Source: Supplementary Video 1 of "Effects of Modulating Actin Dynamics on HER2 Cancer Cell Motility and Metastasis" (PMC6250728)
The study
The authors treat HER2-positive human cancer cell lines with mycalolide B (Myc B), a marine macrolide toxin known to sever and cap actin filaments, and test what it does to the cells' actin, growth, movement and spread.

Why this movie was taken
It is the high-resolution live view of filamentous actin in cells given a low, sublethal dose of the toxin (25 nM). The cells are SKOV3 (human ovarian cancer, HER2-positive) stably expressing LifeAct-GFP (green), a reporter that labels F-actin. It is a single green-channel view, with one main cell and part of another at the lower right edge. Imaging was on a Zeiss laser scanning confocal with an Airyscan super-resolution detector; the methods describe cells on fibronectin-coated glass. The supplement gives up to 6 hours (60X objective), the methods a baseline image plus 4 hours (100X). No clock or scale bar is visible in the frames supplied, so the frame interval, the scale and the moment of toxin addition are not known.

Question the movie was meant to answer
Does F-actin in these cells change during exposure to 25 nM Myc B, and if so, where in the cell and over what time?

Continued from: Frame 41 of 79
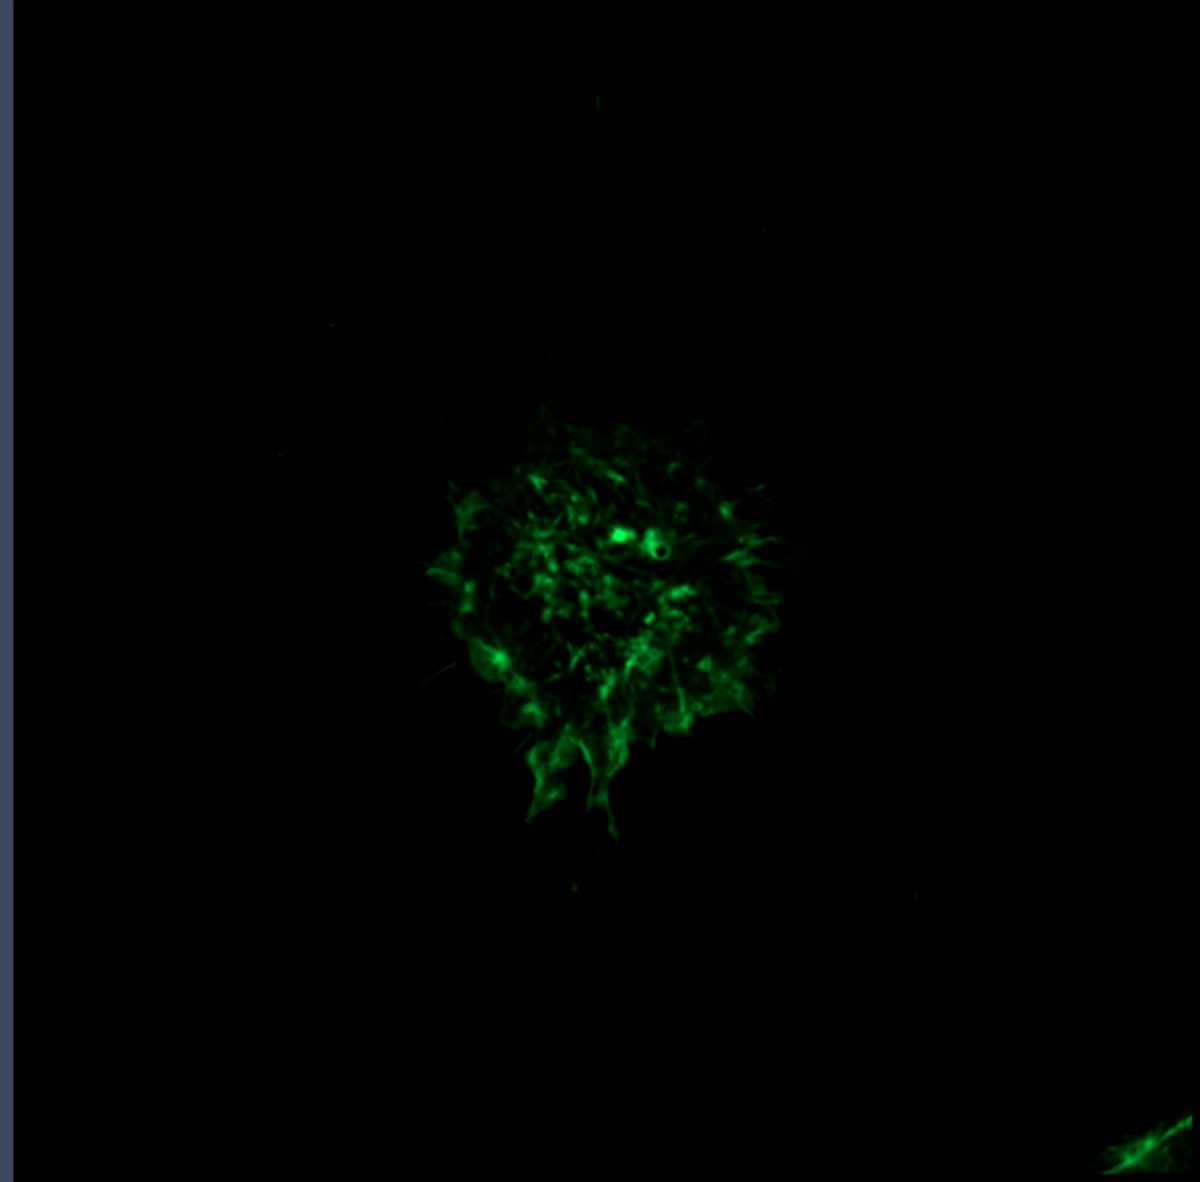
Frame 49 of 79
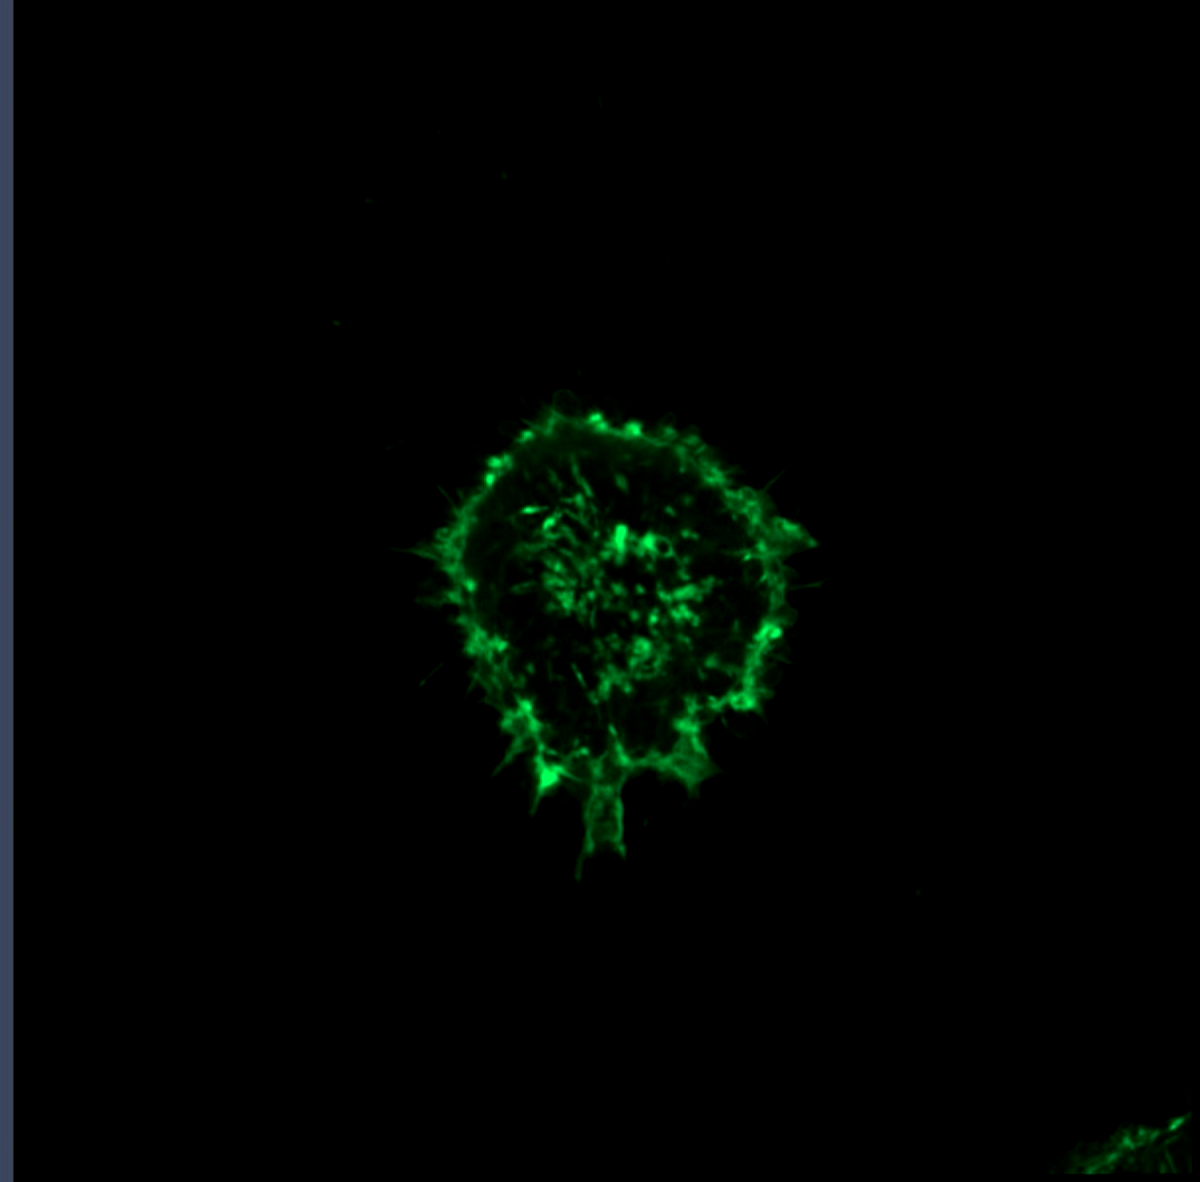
The cell is rebuilding F-actin at its edge without restoring stress fibres. Patchy protrusions along both flanks first join into a thick cortical band, while the broad pole pushes out a faint fringe that fills in more slowly and is beaded with bright knots by the end. The whole rim looks brightest in the last step, where focus may help. Inside it, a zone poor in F-actin separates the rim from short rods and puncta that never align into long bundles. Short, capped filaments could probably still be crosslinked into a cortex, whereas long bundles need sustained elongation and firm adhesions; this remains a guess.

At the narrow pole, the middle extension lengthens slightly and widens between two F-actin rails, while another beside it shortens into a bright clump. Spreading is not confined there: the broad pole and both flanks also move outward, and the spread area grows by about a quarter. The ring and its adjacent focus persist.

The neighbour loses its straight bundle early and becomes clumpy, so the difference between cells I noted before may have been mainly one of timing.

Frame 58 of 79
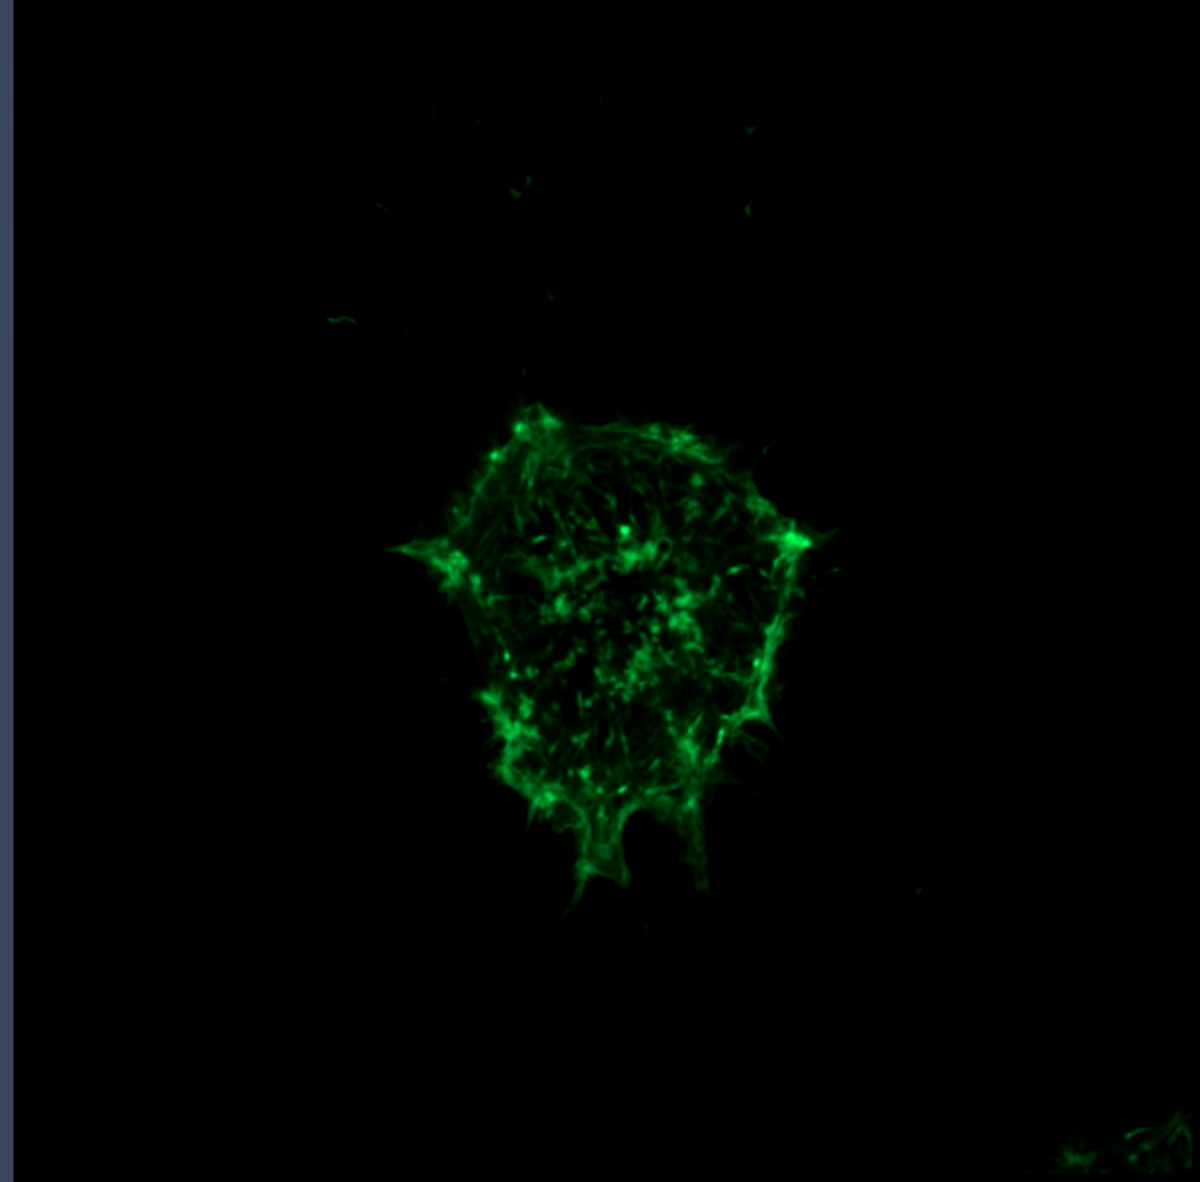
The cell is regaining tension along its edge, with F-actin now organised between discrete anchor points. The thick, knotted rim thins and loses its beads, and between frames 55 and 58 the rounded outline becomes angular: F-actin concentrates at a few pointed corners, while the margins between them straighten or curve inward. The flank facing the neighbour gains a nearly straight edge bundle, and fine arcs run across the broad pole. Myosin pulling between renewed adhesions probably produces this shape, though neither is labelled.

The cell also keeps spreading at the narrow pole, where the middle extension widens and a second, thinner one grows beside it. Fine filaments gradually fill the F-actin-poor zone inside the rim; focus may contribute. This weakens my guess that short, capped filaments could rebuild only cortex: some longer assembly seems possible. The deep interior remains mostly fragments and clumps, so stress fibres spanning the cell have not returned. The neighbour, although dimmer, also shows short curved bundles.

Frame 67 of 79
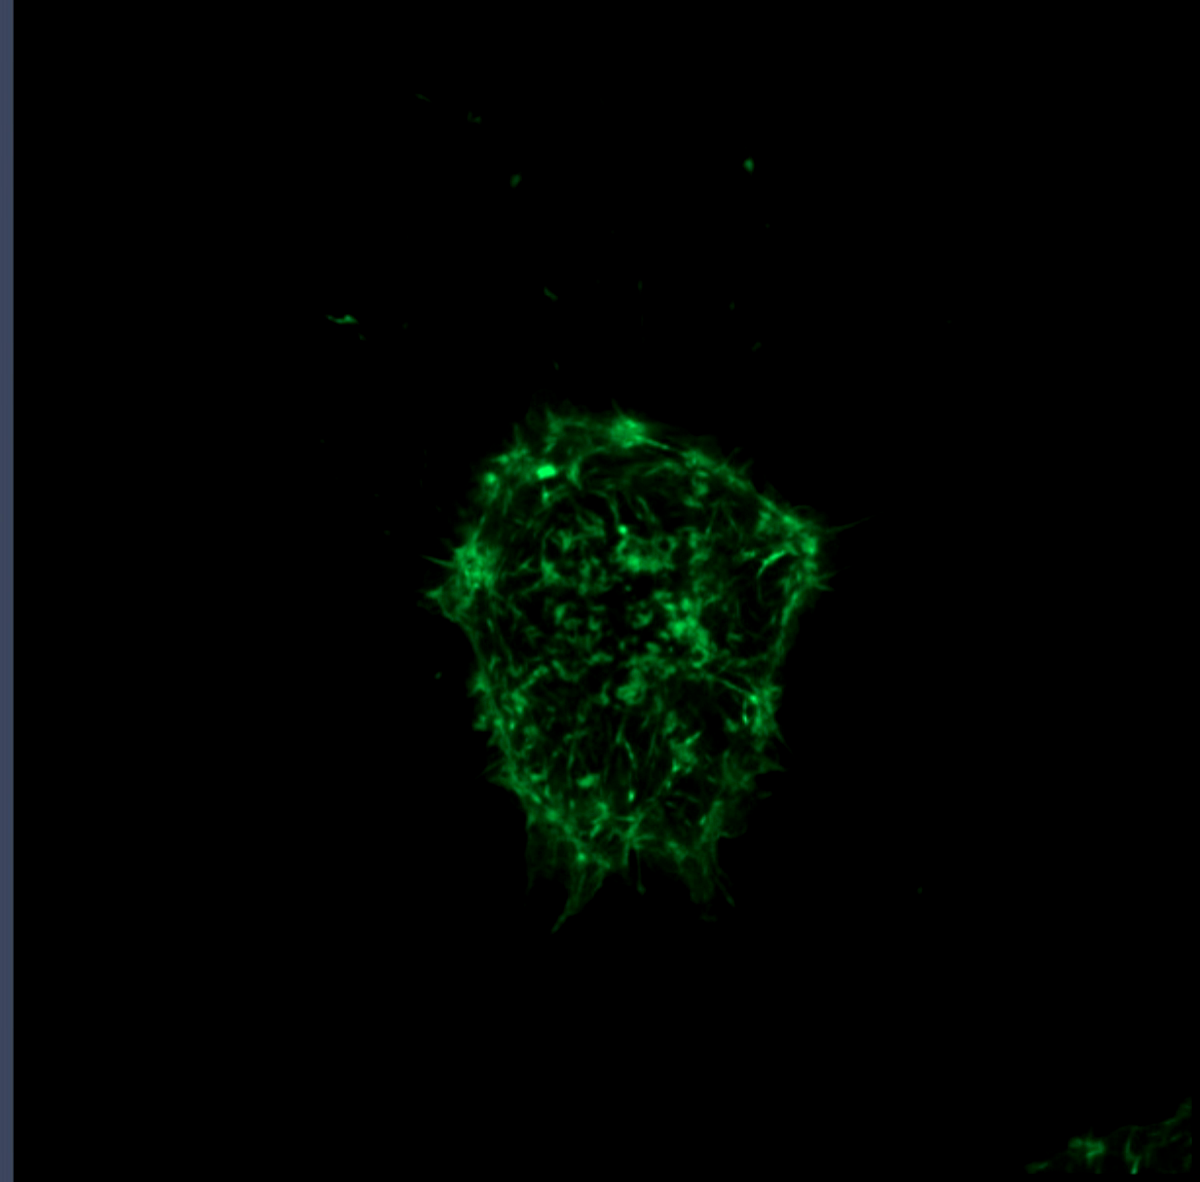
The cell is now spreading at the narrow pole as a sheet rather than as separate prongs. Dim F-actin fans out beside the extension nearer the neighbour by frame 63 and fills much of the gap between the two, and the body edge then advances until only their tips protrude. This probably reflects lamellipodium-like assembly of a branched network, so some barbed ends must still be able to grow, although membrane flowing in from elsewhere could help. Short spikes also appear along much of the margin.

Tension shifts around the edge. The thick bundle on the flank facing the neighbour thins and breaks up, while the other flank gains a more continuous bundle even as its pointed corner draws in and blunts. A new straight bundle links the broad pole to the corner nearer the neighbour. The edge bundles I described at frame 58 are therefore remodelled rather than stable.

Inside, short rods give way to hooks and loops, perhaps buckled bundles or actin on vesicles, and some strands lengthen toward the narrow pole. Stress fibres spanning the cell still have not returned.

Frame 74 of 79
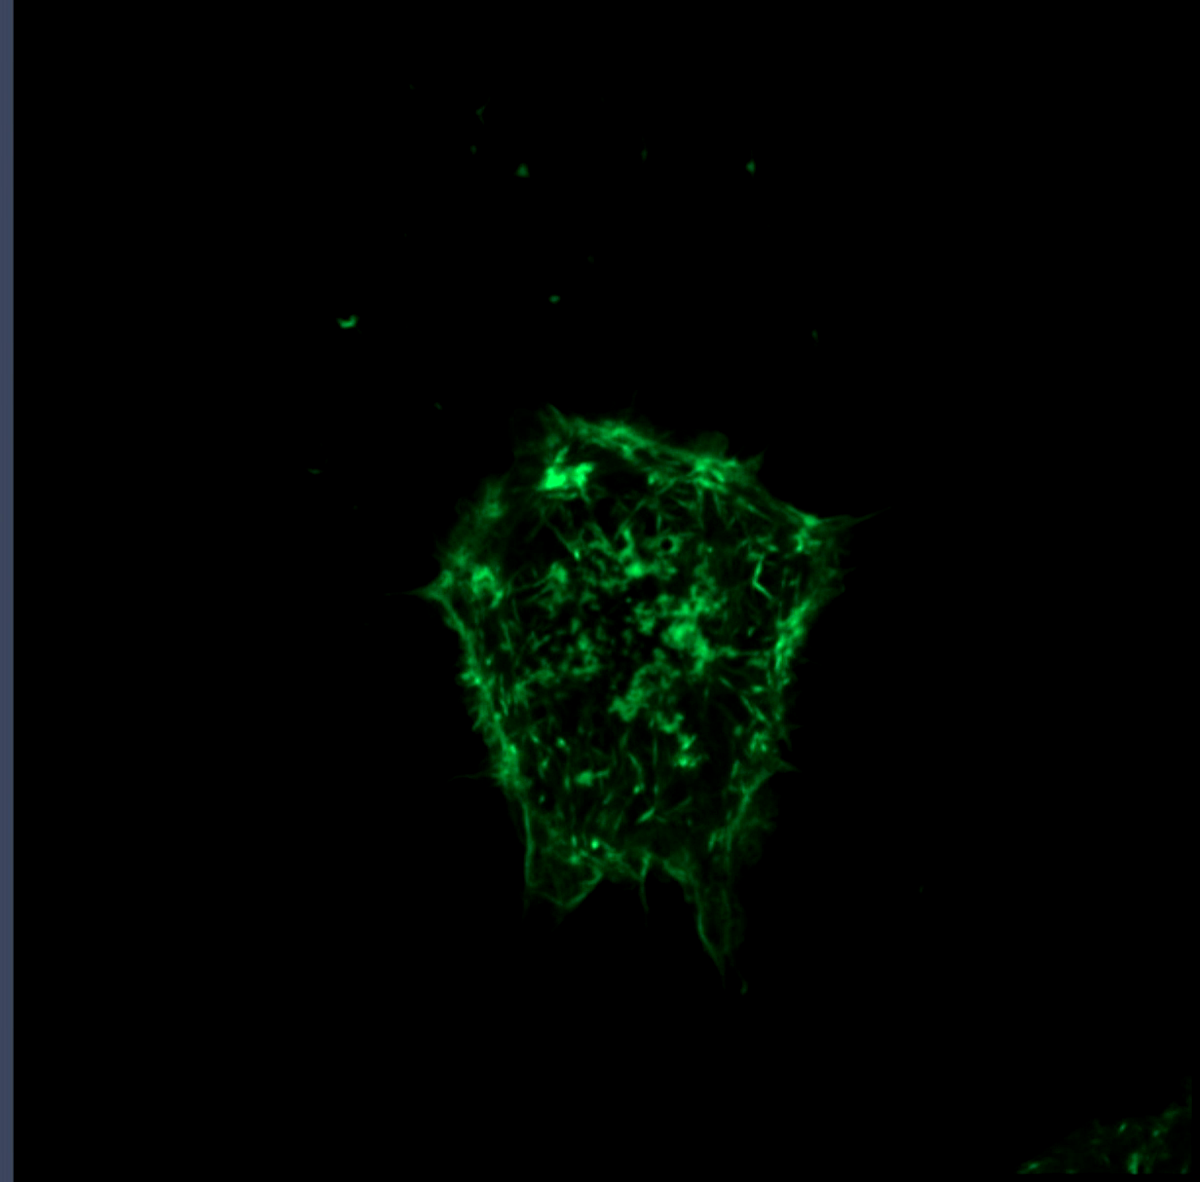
The cell is pulling its edge taut again between a few anchor points. The far-flank corner that had blunted re-sharpens by frame 71 and keeps its point, with a continuous F-actin bundle curving inward from it toward the narrow pole. The opposite corner also sharpens, and bundles thicken along the broad pole. Myosin tension between renewed adhesions remains the likely cause.

At the narrow pole, the extension nearer the neighbour lengthens into a tapered process with F-actin along its sides, while the other shortens and becomes a web stretched between two points. The advance I read at frame 67 as sheet-like spreading has therefore not continued as one front.

Assembly stays uneven. A small focus inside the broad pole grows into a large irregular clump, and a bundle running from it toward the far corner appears, then fades by frame 74. Interior hooks and loops gather into coarse clumps, perhaps severed filaments collected by myosin or crosslinkers. Strands near the narrow pole align but stay short, so long stress fibres remain absent.

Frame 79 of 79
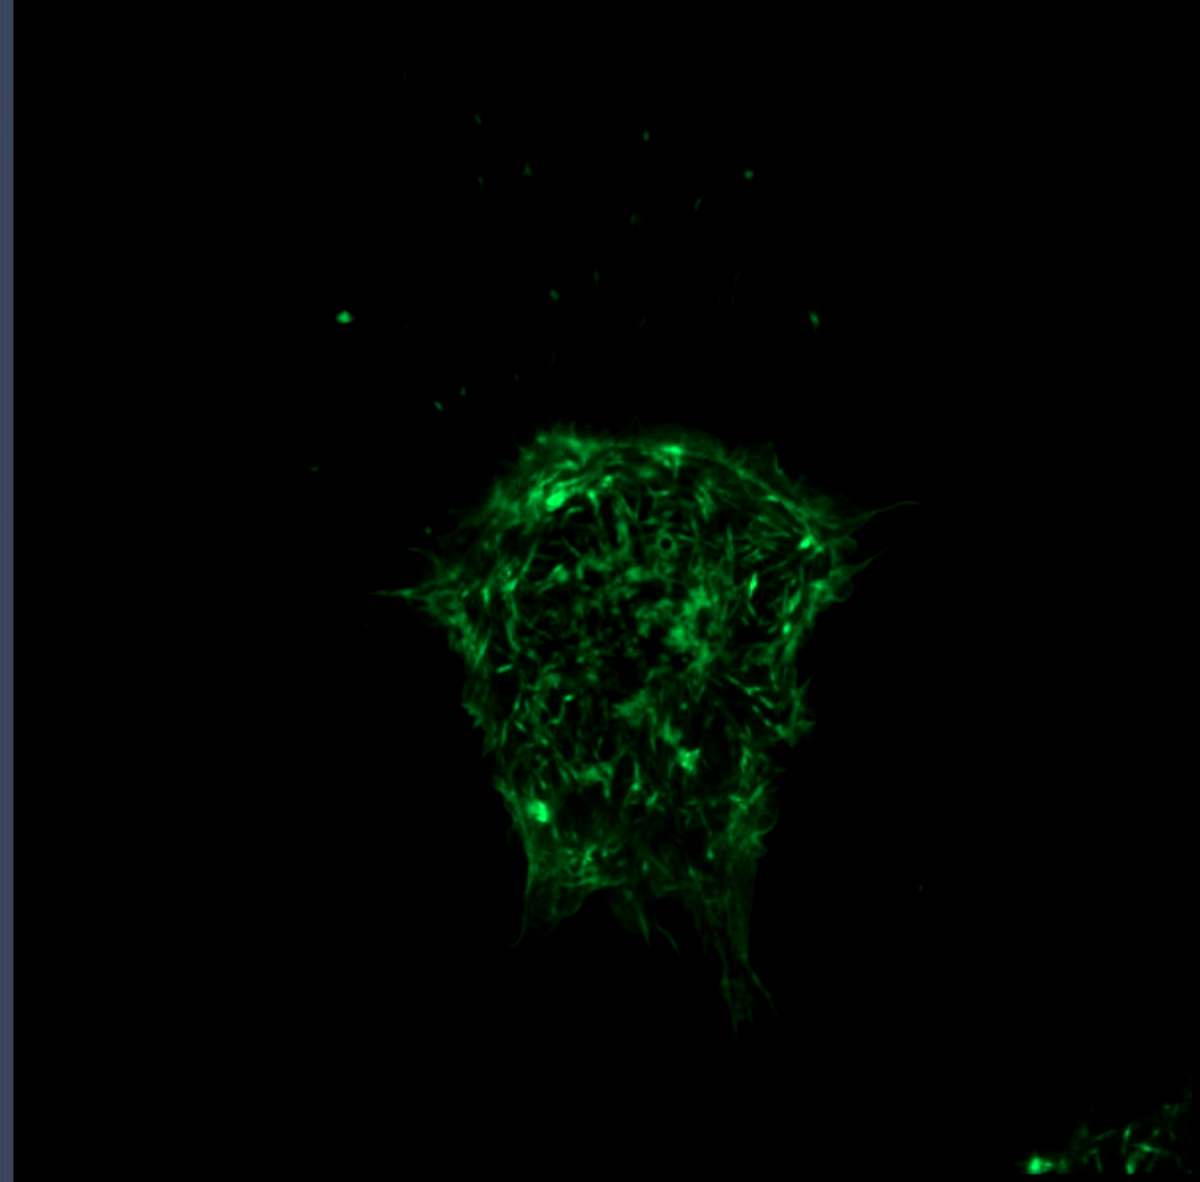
The cell keeps spreading modestly as its F-actin shifts from coarse clumps to many short rods. Both corners beside the broad pole extend long, thin spikes, and the process nearer the neighbour lengthens and forks, so some barbed ends can probably still elongate. The taut edge of frame 74 did not last: the far flank's continuous bundle becomes patchy, while the broad pole's angular edge rounds into arcs.

The large clump there flattens into those arcs, so it was probably not a permanent dump of severed filaments. Interior rods sharpen, some fanning from the corner facing the neighbour, perhaps as short bundles on new adhesions. Rods and outer remnants also sharpen by frame 79, so a plane nearer the glass may contribute. A compact focus still forms at the far flank near the narrow pole.

Overall, F-actin clearly changes: stress fibres disappear, the edge blebs and then recovers to about 60% of its starting area, but no cell-spanning bundles return. This fits sublethal severing and capping; this movie holds no untreated cell, so by itself it cannot exclude imaging stress.

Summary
This SKOV3 cell holds its spread shape by balancing adhesion, probable myosin tension and F-actin turnover. No clock is visible, so I time events by frame number. At frame 1, thick stress fibres line both flanks. The margin then retreats almost without pause to about frame 27, when the spread area is only a fifth of its starting value. Retraction fibres left outside break into pieces, F-actin gathers into clumps, and one flank's bundles are lost by frame 20. Blebs start by frames 17–20 and crowd the edge by frame 31, probably as pressure pushes membrane out through weakened cortex; the last long stress fibre is gone by frame 41. The cell then recovers in part: pointed protrusions replace the blebs, a thick cortical rim forms by frame 49, and tense edge bundles between corners follow at frame 58. Through frame 79 it re-spreads, mostly at the narrow pole, to about 60% of its starting area, so actin assembly probably continues. Its interior becomes a field of short rods and clumps, and no cell-spanning stress fibres return.

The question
Partly answered. F-actin clearly changes. Long stress fibres along the flanks and interior are lost between frames 5 and 41; the edge retracts (frames 1–27), blebs (from about frame 17, most at frame 31) and rebuilds (frames 41–79), while the interior ends as short rods (frame 79). LifeAct signal in the imaged plane falls to about an eighth by frame 27 and recovers to about half, which simple bleaching cannot explain, though focus and area contribute. The neighbour also loses spikes, blebs and loses its bundle, though not in step. The study's companion movies support a toxin effect: a DMSO-treated cell filmed from 47 to 137 minutes keeps its body and spikes without blebbing, while a cell in 50 nM retracts by about 30 minutes, fills with F-actin puncta and does not re-spread by 132 minutes. Each shows one main cell on a different microscope, and the time of toxin addition here is unknown, so cause is likely but not proven. The movie also gives no times in minutes: 13 of its 79 frames repeat the one before, leaving 66 distinct images over an unstated interval.

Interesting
First, the cell re-spreads without long stress fibres. Edge assembly may tolerate capping better than long bundles do, or the available toxin may be falling. The recovery is notable because the related mycalolide A was thought to disrupt filaments irreversibly by severing them and binding monomers tightly [PMC6525181]. I am confident of the pattern, not the cause. Washout, re-dosing, and imaging of Arp2/3, myosin and paxillin would test it.

Second, re-spreading is lopsided. The narrow pole passes its original body edge and reaches roughly where its old threads ended in frame 9, while the broad pole stays withdrawn. The cell may be reusing adhesion sites left behind, as dividing cells re-spread along retraction fibres [PMC7614879]; confidence is low, as this is one cell. Tracking integrins, or repeating this on micropatterned fibronectin, would test it.

Third, an F-actin ring persists nearly in place from frame 1 to frame 79, fading from a bright ring to a faint rim around a dark centre, while puncta remain outside the withdrawn broad pole. The ring could be stable actin on a vesicle or podosome-like structure; the puncta could be membrane remnants such as migrasomes, which form on retraction fibres [PMC9950420]. I am fairly sure they persist, not of their identity. Membrane dye, endosome and Tks5 markers for the ring, tetraspanin labelling for the puncta, and FRAP could tell.

